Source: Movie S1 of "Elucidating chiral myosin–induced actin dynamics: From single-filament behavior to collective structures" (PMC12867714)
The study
The authors use purified proteins, not living cells, to test how a fast plant myosin, Chara corallina myosin XI (CcXI), moves actin filaments, first singly and then at higher filament densities.

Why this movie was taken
It is the basic single-filament recording, in the standard in vitro motility assay. The motor domain of CcXI (CcXI MD, made in insect cells) is fixed at random on a coverslip; fluorescently labelled actin filaments (actin purified from chicken skeletal muscle) are added with ATP, at a low concentration so that single filaments can be followed. Filaments appear white on a dark background; the myosin is not visible. The view is from the objective lens side, that is, the myosin side. The file opens with a title card, then shows a single panel with a printed clock at upper right, whose units are not explained. Played in real time; frame interval not stated. Scale bar 10 µm.

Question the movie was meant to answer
How do individual actin filaments move over a surface coated with CcXI MD, and what paths do they follow?

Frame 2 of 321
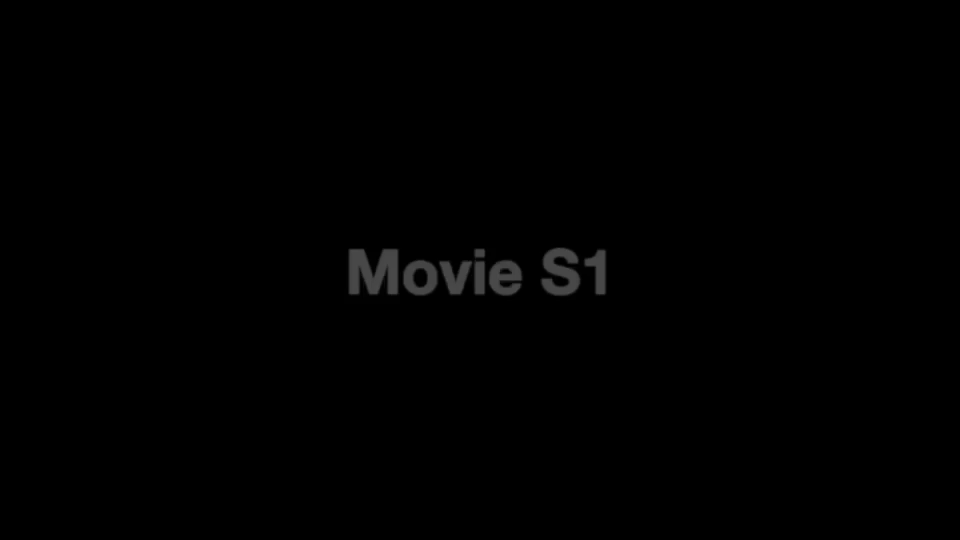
The system is a reconstituted motor: purified motor domains of Chara myosin XI, stuck at random on glass, and fluorescent actin filaments free to be propelled over them by ATP. In living Chara cells, myosins XI pull organelles along fixed actin cables toward their barbed ends, driving the fastest cytoplasmic streaming known, about 70 µm/s; CcXI itself reaches about 20 µm/s at full length, and faster relatives found in Chara braunii are the likelier main engines (PMC8872768). Here the geometry is inverted. Each head binds actin, makes its stroke as it releases phosphate and ADP, then lets go when ATP binds. Because the motors are anchored, the filament should slide with its pointed end leading. The randomly oriented heads impose no common direction; filament polarity sets which way each filament goes, and the leading tip, as it is caught by successive heads, sets the path that the rest of the filament follows. Muscle actin serves as the track because actin is highly conserved.

Keeping filaments sparse removes most collisions, so any consistent straightness, wandering or turning would point to the motor–filament interaction itself, and the known viewing side lets a turn's handedness be assigned.

Only the title card is showing, so no filament is visible yet and the frame gives no evidence about attachment, speed or path.

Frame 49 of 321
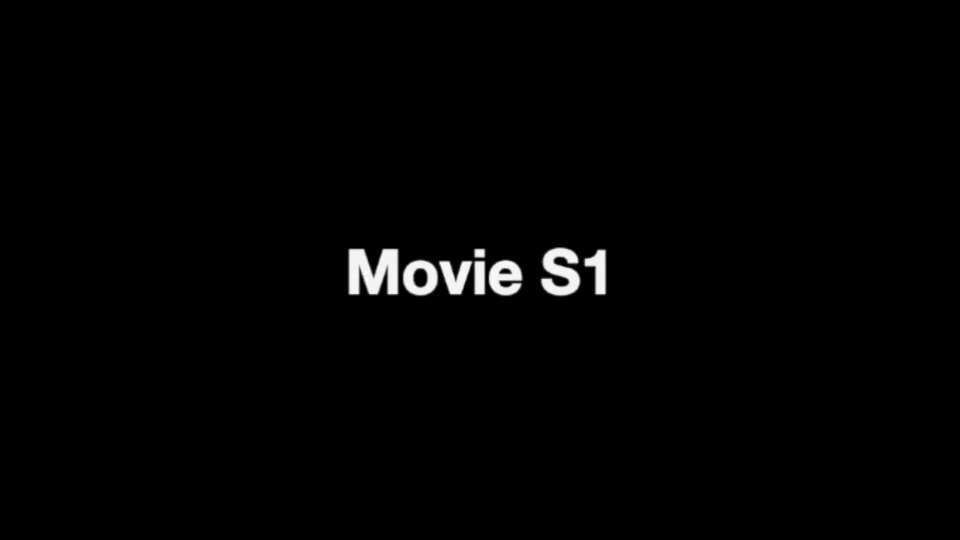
The motor–filament system has not come into view yet: the title card still fills the frame, so no actin filament can be followed, and nothing here bears on how CcXI binds, how fast it drives actin or what path a filament takes. The brightening lettering is editing, not fluorescence, and this stretch should be left out of any timing of filament movement.

When filaments appear, the first things to establish are whether each one slides continuously along its own length, which would indicate that enough active heads are holding and pushing it, and whether its tail retraces the route of its tip. Repeated bending to the same side in many separate filaments would suggest a bias built into the motor–actin interaction, whereas left and right turns in equal measure would fit thermal wandering of the free tip between heads.

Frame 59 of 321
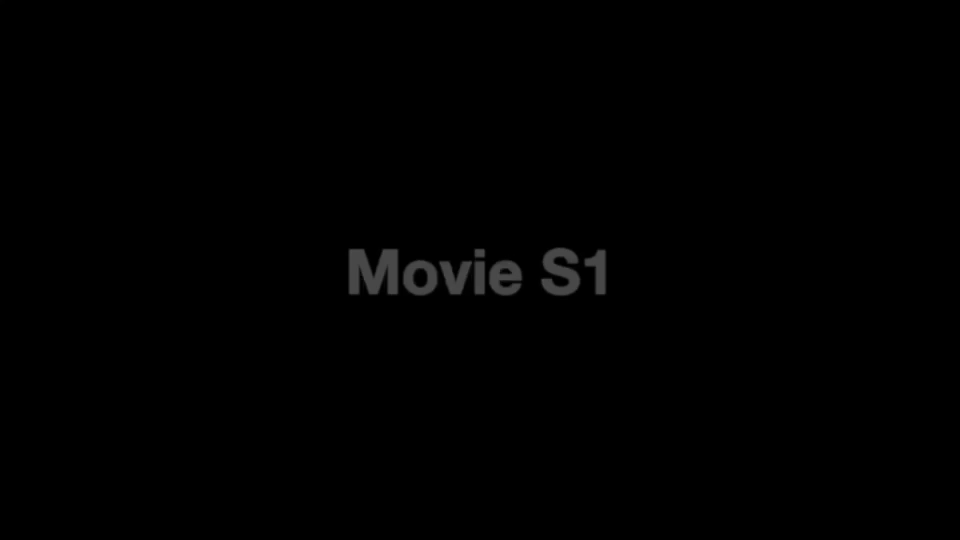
The motors and filaments are still out of view: only the title card is present, now fading out, so no actin has yet been seen binding, sliding or turning on CcXI. The dimming is an edit, not photobleaching or filaments leaving the surface, and it says nothing about the myosin.

One expectation is worth setting before filaments appear. CcXI heads cycle very fast in other work, at up to 580 ATP per second, with a calculated duty ratio of 43% (PMC8872768). Together those imply that a head holds actin for under a millisecond per cycle, yet for a large share of its cycle. Only two or three heads within reach should therefore be needed, on average, to keep one attached. If the surface is dense enough, even short filaments should glide without drifting off; if it is sparse, they would probably swing about a single contact point or diffuse away. That attachment needs checking first, because a loosely held tip could wander for reasons unrelated to how the motor steers actin.

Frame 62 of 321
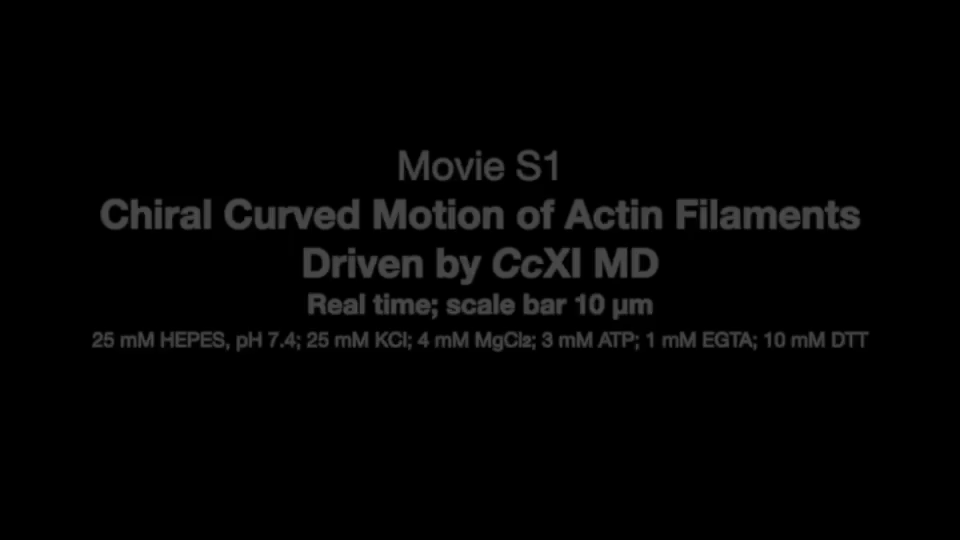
The motors and filaments are still out of view, but a second card gives the conditions they work under. With 3 mM ATP and 4 mM MgCl₂, most ATP is MgATP, so heads should rarely wait long for the ATP that releases them from actin, which favours fast sliding. The low salt, 25 mM KCl, probably strengthens weak electrostatic binding and helps briefly attached heads keep filaments on the surface. EGTA chelates calcium, making calcium-driven changes in the motor an unlikely cause of any turning.

The card calls the motion "chiral curved", which is the authors' conclusion and gives no handedness; it still has to be checked against filaments turning to the same side. One likely mechanism is a sideways component in each power stroke.

The construct also limits speed. A myosin XI motor domain keeps a lever of about 3.5 nm, against 23 nm in the full-length motor with its six light-chain sites, and moves actin about five times more slowly (PMC8872768). Converter rotation on that short lever therefore probably produces most of the stroke here.

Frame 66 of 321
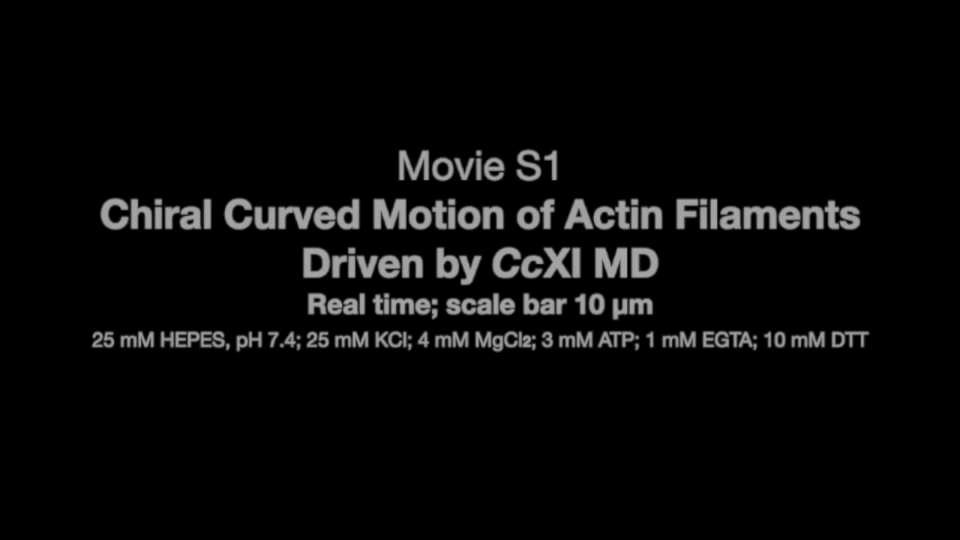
The motors and filaments are still out of sight: the conditions card only brightens, so this interval says nothing about how CcXI holds, drives or turns actin.

One listed ingredient matters for reading the paths to come. DTT, at 10 mM, keeps protein thiols reduced and probably limits oxidative damage to the heads under illumination. In other gliding assays, damaged heads that bind actin but do not release it can pin a filament's front while active heads keep pushing from behind, so the filament buckles or spirals around a fixed point. That could look like curved motion without any chirality in the power stroke. Freely gliding filaments whose tips keep advancing around open arcs, turning to the same side at many different places on the surface, would argue against pinning.

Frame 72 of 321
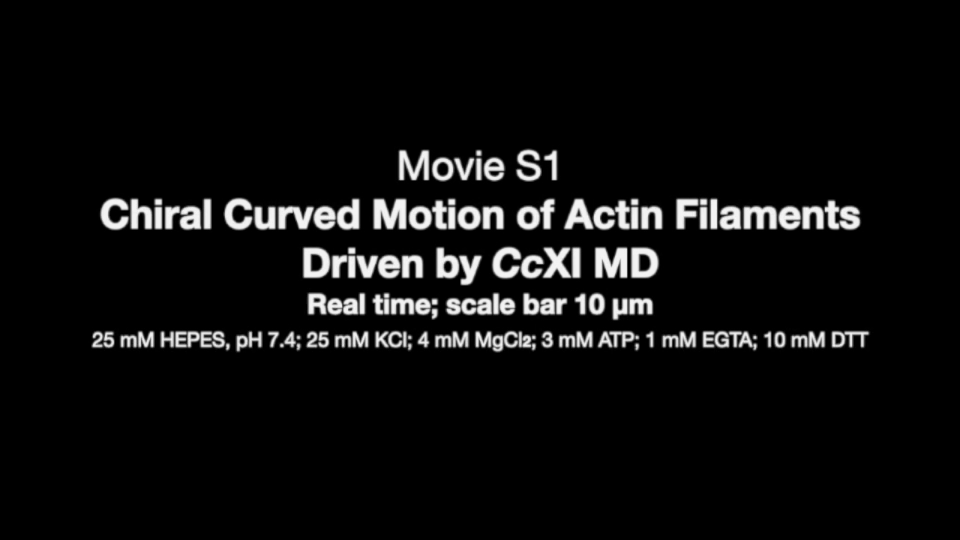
The motors and filaments are still out of view: the conditions card only approaches full brightness, so nothing here shows how CcXI holds, drives or turns actin.

Flow or stage drift is another alternative to keep in mind once filaments appear. Either would carry all filaments toward the same side of the chamber, whatever their heading. A bias built into the motor–actin interaction should instead turn each filament to the same side relative to its own direction of travel, so filaments heading in opposite directions would bend toward opposite sides of the chamber yet circle in the same sense. Other myosins are known to twirl gliding actin about its long axis, and at least one, Drosophila myosin 1D, drives it in leftward circles (PMC10646037, PMC10374968), but twirling alone need not curve the path. It would probably have to be coupled to the surface, for example by the leading tip rolling or being pushed sideways before the next head catches it.

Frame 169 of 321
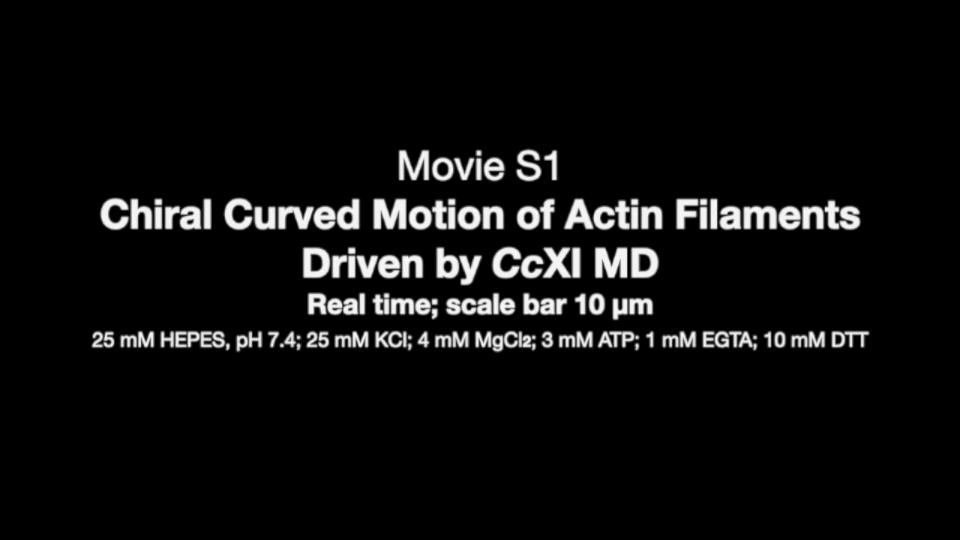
The motors and filaments are still out of view: the conditions card stays up throughout and only begins to dim at the end, so nearly a hundred frames add nothing on how CcXI holds, drives or turns actin.

One benchmark will help when filaments appear. Actin's thermal persistence length is about 10 µm in other work, close to the scale bar, so a gliding tip can wander noticeably over that distance by chance. Random wandering should reverse direction, however, and differ between filaments. Paths that keep one sense of turning over several filament lengths, with similar radii in different filaments, would point to a steady sideways bias for each micrometre travelled, probably applied at the leading tip.

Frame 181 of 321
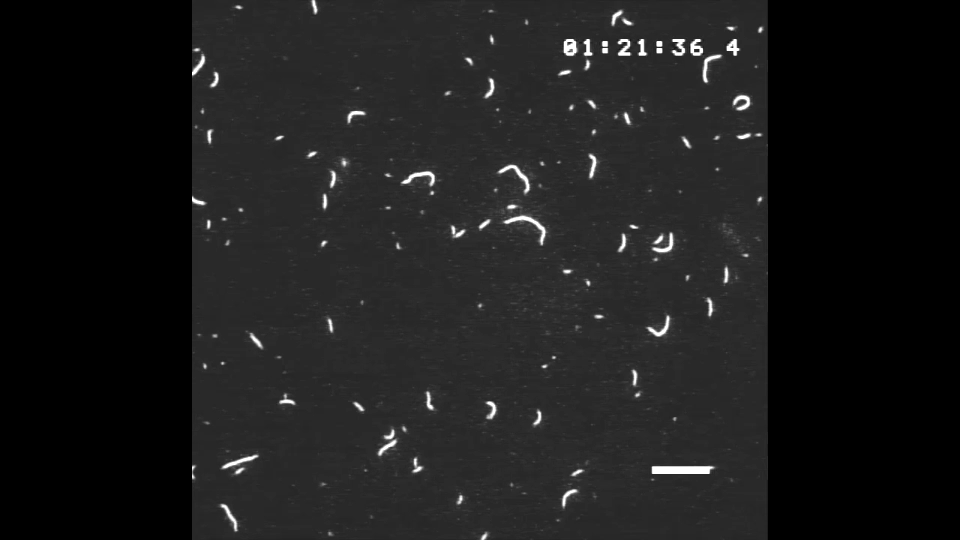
The CcXI surface is now holding actin. Scattered single filaments, from near-points to about 10 µm long, mostly lie in sharp focus along their whole length, which suggests that several heads hold each of the longer ones close to the glass. A faint elongated haze at the right is probably a filament still unbound above the surface. The field only just appears, so this one view cannot show sliding, speed or attachment over time.

Many filaments are already bent into arcs, hooks or U-shapes with radii of only a few micrometres, and one is closed, or nearly closed, into a ring just under 3 µm across. Gentle arcs could be thermal, but bending roughly 6 µm of actin into that ring would cost about 25 kT, so motors probably did the bending. If tails follow their tips, each shape records recent path; a pinned front could also curl a filament, and so could landing already bent. A few filaments are nearly straight, so curvature is not uniform. Handedness cannot be read until the leading ends are known.

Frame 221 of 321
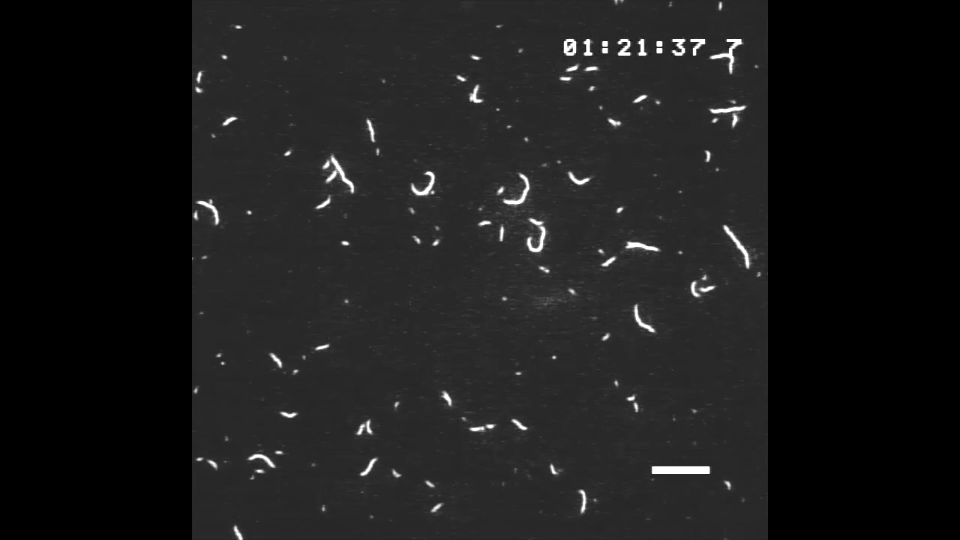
CcXI is now sliding actin continuously and steering most of it the same way. Over 1.3 s on the clock, filaments advance along their own length at about 3.5 µm/s, with tails following tips. Those heading right curve down and those heading down curve left, so paths bend clockwise as viewed from the myosin side, typically with radii near 3 µm and in the tightest hooks below 1.5 µm. Consistent turning across opposite headings argues against drift and random tip wandering, and advancing tips argue against pinning. A sideways component of the stroke, acting at the leading tip, probably supplies the bias, though not absolutely: the ring opened and ran out nearly straight.

The heads also catch filaments from solution. The haze at the right became a sharp 9 µm filament within about 0.1 s, then glided; at upper left, a spot of contact grew into a fully held hook in about 0.2 s. Some hooks therefore keep the shape they landed with and say nothing about steering. In mid-field, the rear 2 µm of the longest filament is splitting off at a bend, probably by breakage.

The speed is close to the 4.7 µm/s published for this motor domain (PMC8872768) and well below streaming in living Chara, probably mainly because the construct lacks most of its lever arm.

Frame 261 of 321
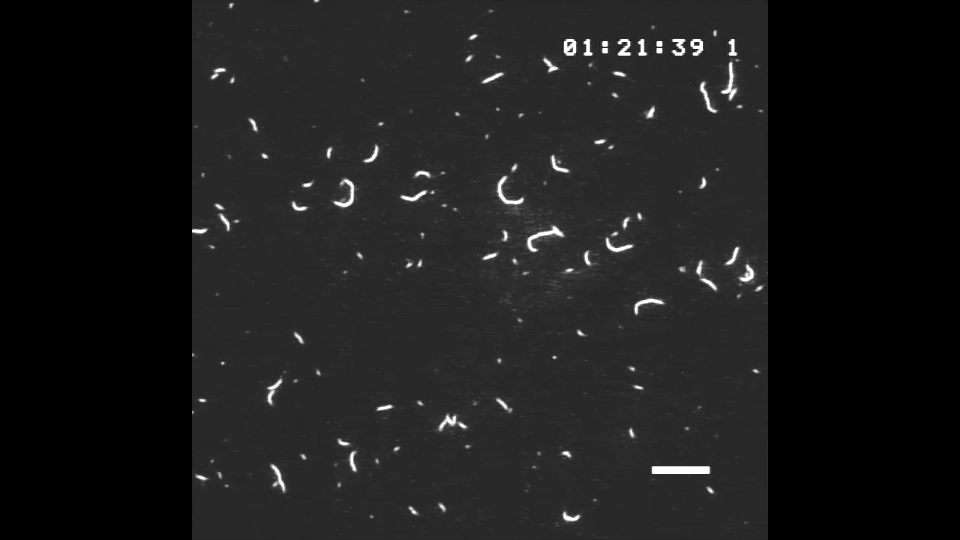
CcXI keeps driving actin around clockwise paths. Over 1.4 s, one long filament near mid-field travels around an arc about 2.5 µm in radius, its tail passing from the arc's right side to its base. Elsewhere, filaments heading left turn up, those heading up turn right and those heading right turn down, so the bias now covers all headings and drift cannot explain it. Sliding stays near 3.5 µm/s.

Radius still varies. The neighbouring filament, now without its rear piece, coils into a ring roughly 1.5 µm in radius, then runs out of it along a straighter course; the freed rear piece glides off on its own, first veering slightly left and then turning clockwise. Each new stretch of path is probably set afresh where heads catch the leading tip, adding chance to a steady sideways push.

The long filament captured earlier at the right kinks and then appears to break into pieces of about 4 and 5 µm. Its front piece hooks and its rear piece veers, both clockwise. Its front had slowed to about 2.3 µm/s while its rear kept about 3.5 µm/s, so heads behind probably pushed it into a buckle that snapped. Because both pieces turn, the bias does not depend on one particular original tip.

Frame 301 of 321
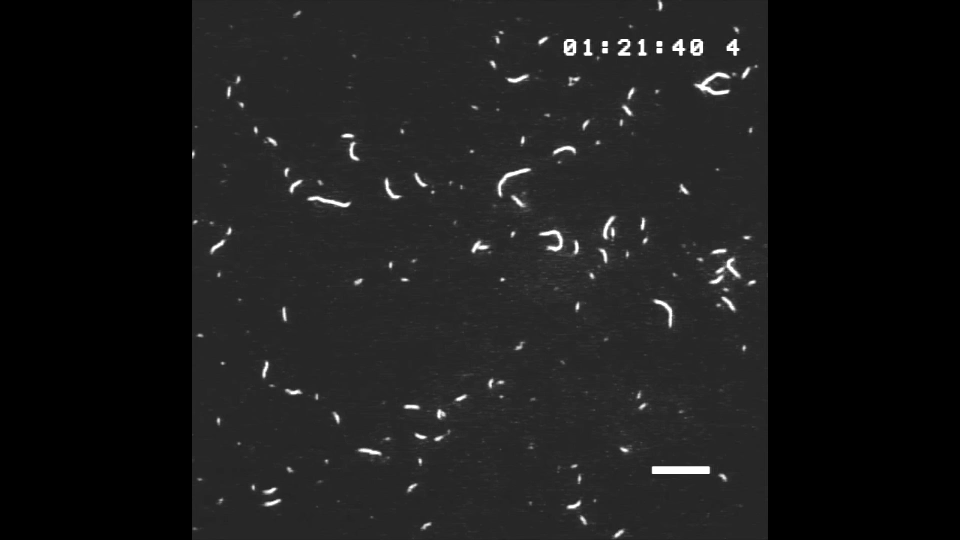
CcXI keeps circling actin clockwise while varying how tightly each filament turns. Over 1.3 s, filaments advance about 3.5 µm/s. The long mid-field filament runs off its arc onto a straighter stretch, whereas the one just below it bends its front down and back into a U as its rear follows. At left, a tightly hooked filament unrolls into a nearly straight one about 7 µm long. Curvature therefore seems to be set anew at the front, then inherited by the trailing body, as expected if heads there push sideways.

At upper right, two filaments heading in opposite directions, one up and one down, turn right and left respectively, both clockwise; from about 39.7 s the second one's front meets and crosses the first one's rear, nearly closing a loop. Filaments only 1–2 µm long turn clockwise about as sharply as longer ones, so the bias does not need a long body or many heads. Two short filaments, at upper right and near the lower edge, bend left instead, one of them as it meets a neighbour.

Beneath the mid-field arc, a blur sharpens into a short bound stretch with a hazy far end, probably a longer filament being captured from solution. At lower left, a filament about 5 µm long separates near its middle into two, probably by breakage, and both halves turn clockwise.

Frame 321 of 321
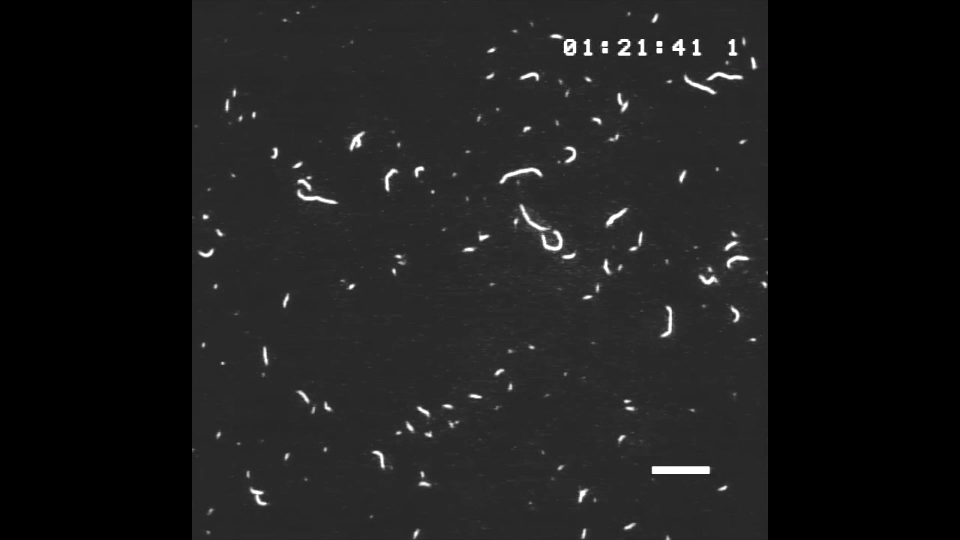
CcXI steers most actin clockwise to the end of the movie. Over 0.7 s, filaments still slide at about 3.5 µm/s: the mid-field filament, now heading right, begins to bend its tip down, the lower-right one begins to hook from down to left, and the longest at left turns from left to up. The U-shaped filament tightens into a nearly closed ring about 1.5 µm in radius, probably because heads keep pushing its front sideways. The two short filaments that had swung left bend back clockwise, so such departures are brief.

At upper right, the two oppositely headed filaments finish sliding past each other without visibly stopping or turning to share a direction. Each tip therefore still follows its own polarity at this density.

The captured filament beneath the mid-field arc stays short and hazy at one end for about half a second, then comes into focus over about 6 µm within roughly 0.1 s. A first contact that holds only one end can thus be followed by rapid binding of the rest as more heads catch it.

The movie thus shows a clockwise bias with variable radius; the sideways stroke remains an inference.

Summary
Randomly anchored CcXI motor domains use ATP to slide actin lengthwise. Cards occupy the movie until frame 181, and the filaments are then followed for about 4.7 s (clock about 36.4 to 41.1 s, reading the last digit as tenths, which matches 30 frames per second in real time). By 37.7 s (frame 221) the heads were propelling filaments continuously at about 3.5 µm/s, with tails following tips. Most paths curved clockwise seen from the myosin side: 70 of 77 tracks turned that way by more than 20°, and only three turned the other way, one of them an overlapping pair. Short filaments turned about 17° per µm, with a typical path radius near 3 µm; the tightest coils were about 1.5 µm or less. By 39.1 s (frame 261) filaments with all headings turned the same way. Curvature stayed variable: rings opened, hooked filaments straightened (40.4 s, frame 301), a U-shaped filament tightened into a nearly closed ring by 41.1 s (frame 321), and two short filaments swung left briefly. Heads captured at least three filaments from solution, and three others appeared to break. My interpretation is that the heads push the leading tip sideways as well as forward, and the trailing body inherits its path. The movie does not show the stroke itself.

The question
Individual filaments glide smoothly along their own length and follow curved, predominantly clockwise paths as viewed from the myosin side, including arcs and near-complete loops interrupted by straighter stretches. The movie answers the question of path and handedness clearly. Frames 181–221 establish sliding and direction; frames 221–261 show the same turning sense across different headings, which argues against drift; frames 261–321 show persistence and variable radius. The turning rate is similar, 17–20° per µm, for filaments heading in all four directions, and net drift is only about 0.2 µm/s. The speed is close to the 4.7 µm/s published for this motor domain (PMC8872768). About 4.7 s is too short for long-term trajectories, there is no comparison motor, and the molecular cause of the bias is not tested.

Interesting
1. Filaments switch between tight turns and straighter runs; average path radius among short filaments spans roughly 2 to 10 µm. Local head spacing or orientation may reset the tip's direction. I am confident of the variation, not the cause. Tracking tips across several motor densities, and comparing successive filaments crossing the same spot, would separate surface patches from chance.

2. At upper right, two oppositely headed filaments meet, cross and pass each other without visibly stopping or aligning (frames 276–321). Single contacts may steer weakly, so any collective order at higher density might need many encounters. This is one case, and a short filament nearby did swing left as it met a neighbour, so confidence is low to moderate. Measuring angles before and after many collisions, with and without a crowding agent, would test it.

3. Three filaments come apart: in mid-field (frames 218–224), at the right (frames 230–236) and at lower left (frames 279–285). Length is conserved each time, and every new piece ends up turning clockwise, one after a brief veer left. At the right the front slowed while the rear kept going, so compression by heads behind may buckle and snap actin, while a newly made front is steered normally. The mid-field filament split at a bend. Breakage is likely, but separation of filaments lying end to end is not excluded. Two-colour segmented filaments, with stiffness or head density varied, would test this.

